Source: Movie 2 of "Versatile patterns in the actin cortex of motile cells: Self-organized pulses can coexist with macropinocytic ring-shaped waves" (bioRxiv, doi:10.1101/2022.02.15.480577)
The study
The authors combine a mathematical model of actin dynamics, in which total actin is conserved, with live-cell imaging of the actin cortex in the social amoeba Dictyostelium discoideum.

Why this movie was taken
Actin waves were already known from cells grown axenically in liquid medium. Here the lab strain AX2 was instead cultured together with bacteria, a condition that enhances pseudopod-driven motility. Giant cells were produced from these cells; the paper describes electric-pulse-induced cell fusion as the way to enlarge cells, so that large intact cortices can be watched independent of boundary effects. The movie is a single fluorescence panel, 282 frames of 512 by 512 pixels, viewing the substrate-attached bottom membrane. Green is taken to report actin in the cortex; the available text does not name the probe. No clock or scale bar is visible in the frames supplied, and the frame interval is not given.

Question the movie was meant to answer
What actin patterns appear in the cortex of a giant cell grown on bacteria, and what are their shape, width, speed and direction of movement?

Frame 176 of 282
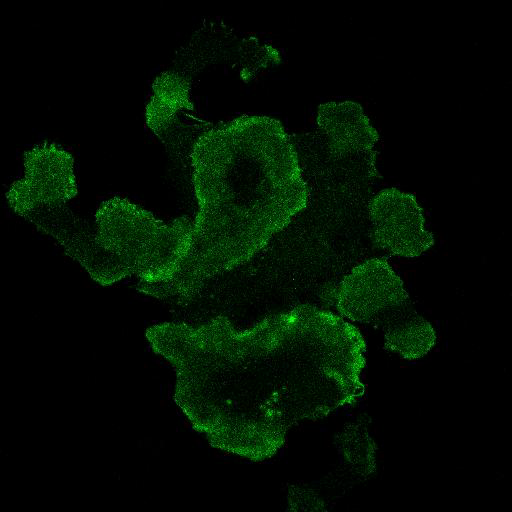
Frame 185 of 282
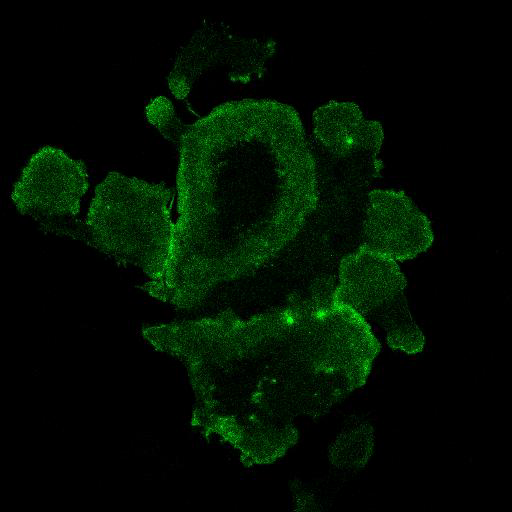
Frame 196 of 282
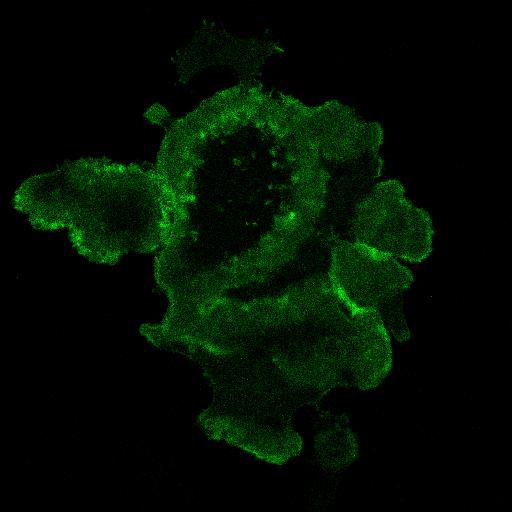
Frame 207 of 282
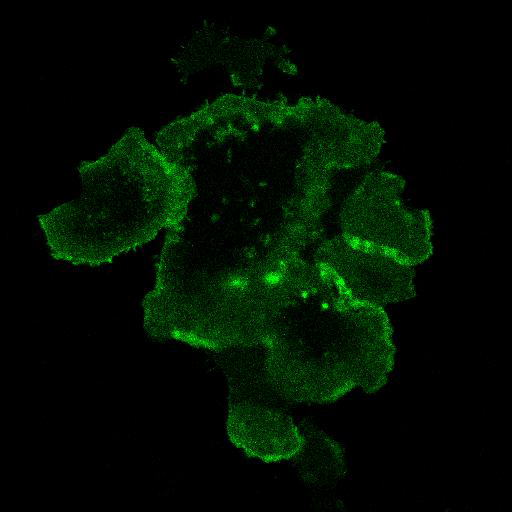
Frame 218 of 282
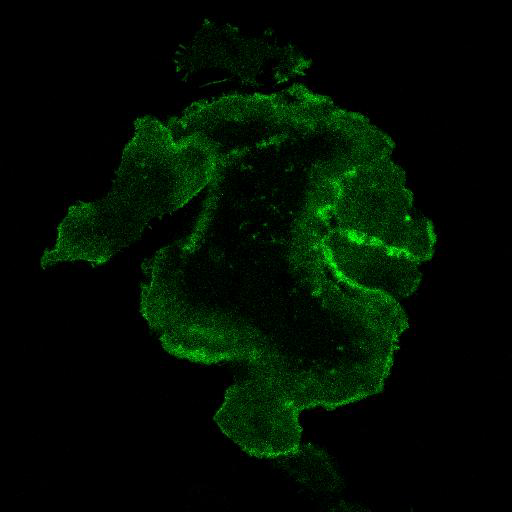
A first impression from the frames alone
A small neighbour present from the start seems to disappear inside an actin arch of the giant cell: engulfment, fusion or being lifted off. Seen: a small cell to the right can be followed from frame 1, becomes dumbbell-shaped near 177 and is wedged between the giant cell's right-hand lobes by 193-207. The giant cell then forms one of the brightest structures in the movie, an arch around it (225-241). The enclosed profile shrinks to a small outer bud (241-249) and is gone by about 257, and no free cell is seen leaving. This conflicts with the notes' reading of a pinched lobe of the giant cell. Inference: phagocytosis-like uptake, late fusion or extrusion above the substrate. Giant Dictyostelium cells eating amoebae is known from the sexual cycle, but nothing here shows that the cycle is under way.

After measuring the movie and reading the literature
A giant amoeba closes over a smaller neighbour
In one event, a separate small amoeba is flanked by two lobes of a giant fused amoeba and its footprint on the glass shrinks to nothing in about a minute and a half, but this one-plane, one-colour movie cannot tell whether it was swallowed, fused or pushed up off the glass.

First, what is missing. The fate of the small cell needs a z-stack and a second colour. Neither exists, so the cause is untested. This is 1 event, in 1 of 3 movies.

A giant amoeba made by electrofusion shares the field with smaller cells of its strain. The neighbour on its right is a separate cell in the imaged plane: black background parts the two at the start. It then presses against the giant and pulls away, leaving a clear gap at frames 125-131. So its 1 one-sided contact ended harmlessly.

The second contact differs. From about frame 183 an upper and a lower lobe flank the neighbour, and the seams become very bright. The footprint peaks at 4277 pixels at frame 214, halves by 231 and is below 3% at 243; five tracker settings agree. With time and scale inferred from Fig. 3a, about 190 square micrometres vanish in about 87 seconds. No cell is seen emerging up to frame 282.

The first description needs one correction. The bud at 241-249 is the tip of the upper lobe. The neighbour is the dim strip inside it, gone by about 243. I take the upper lobe to be the giant's own, since it grows from the giant's rim; yet the strip joining them grows very faint at 192-213, so a second cell is not fully excluded.

Three fates remain. Being squeezed up off the glass needs least, because imaging was in one plane near the bottom membrane; about 40%. Against it, the neighbour's inside brightens after 214, partly by blur. Engulfment, about 30%, fits the closing cup and its pace, but no vacuole or sealing rim is seen. Fusion, about 18%, is disfavoured because the bright border lasts until a quarter of the footprint remains; that border includes the giant's actin, so the test is weak.

The paper does not report this. Its figure from this movie ends near frame 121 and its text concerns waves and pulses. The other two movies, sampled, show 0 comparable losses and no two-sided enclosure to test.

Amoebae eating amoebae is known: D. caveatum ingests D. discoideum in 2-3 minutes, and the sexual zygote of D. discoideum eats its own kind. I found no report for an asexual electrofused giant. A second-colour cell inside a vacuole would prove uptake; an intact cell lying on top would end the story.

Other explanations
(1) Engulfment, about 30%. For: cup-like bright enclosure, closure in about 87 s, no reappearance. Against: no vacuole or internal cell seen, no sealing lip resolved, kin uptake not expected outside the sexual cycle. Untested.
(2) Late fusion, about 18%. For: cells had been through starvation and an electrofusion protocol. Against: the bright border persists until about a quarter of the footprint remains, but that border includes the giant's actin, and a pore above the plane would not be seen. Cytoplasmic mixing cannot be read with one probe.
(3) Neighbour always a lobe of the giant, about 3%: black gaps at 1-29 and 125-131.
(4) Escape in plane under the bud or between frames viewed, about 5%: none seen.
(5) Imaging artefact, about 1%: no splice, and adjacent structures stay sharp.
(6) A fading actin patch rather than a lost footprint, about 3%: occurs in Movie 1; here the outline itself closes.
A separate doubt: the upper lobe could be another cell (a check gap, 3.8-6.1 counts). Then the neighbour was trapped between the giant and a second cell; the loss would stand, but 'two lobes of the giant' would not.

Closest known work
Nearest opened: PMC6369745 (passages read): sexual zygotes of D. discoideum feed cannibalistically on surrounding amoebae after cytoplasmic mixing. Same: large cell and own-species prey. Differs: mating cross, uptake established; here one AX2 strain, electrofused, uptake unproven.
PMC1790701 (passages read): D. caveatum ingests live D. discoideum within 2-3 min of contact; also states that the D. discoideum giant zygote ingests its own species. Same: minute-scale surrounding of a live amoeba. Differs: predator species, two-colour proof.
PMC12824319 (passages read): giants by blocked cytokinesis; says electrofused giants are transient; no neighbour uptake in the returned passages.
Abstract only, not opened: PMC2851664 (basal actin waves simulate phagocytic cups), PMC7349700 (furrows in electrofused cells), PMC4374526 (NF1 mutants ingest larger particles).
Left as new: only the single observation that a kin neighbour's footprint is lost beside an asexual electrofused giant. The search covered open-access titles and abstracts in ten queries.

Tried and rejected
Neighbour as a lobe of the giant: rejected by black gaps. 'Outer bud is the neighbour': rejected by frame-by-frame viewing. In-plane exit: none seen at high gain. Splice, duplicate, saturation: none. Tracker settings: five agree on the event. Total connected footprint as a test of added material: 99,584 px at 214, 104,750 at 228, 101,523 at 240, 96,202 at 243, 104,937 at 260; no gain is visible, but touching cells and wave-driven changes make it uninformative. Upper-left fragment at 185-207 as a second example: a lobe on a dim neck that shrinks beside the giant, read as a retracting tail. Long tracking control after 121: failed and not used. Contacts of the left neighbour were seen to end without loss but were not counted.

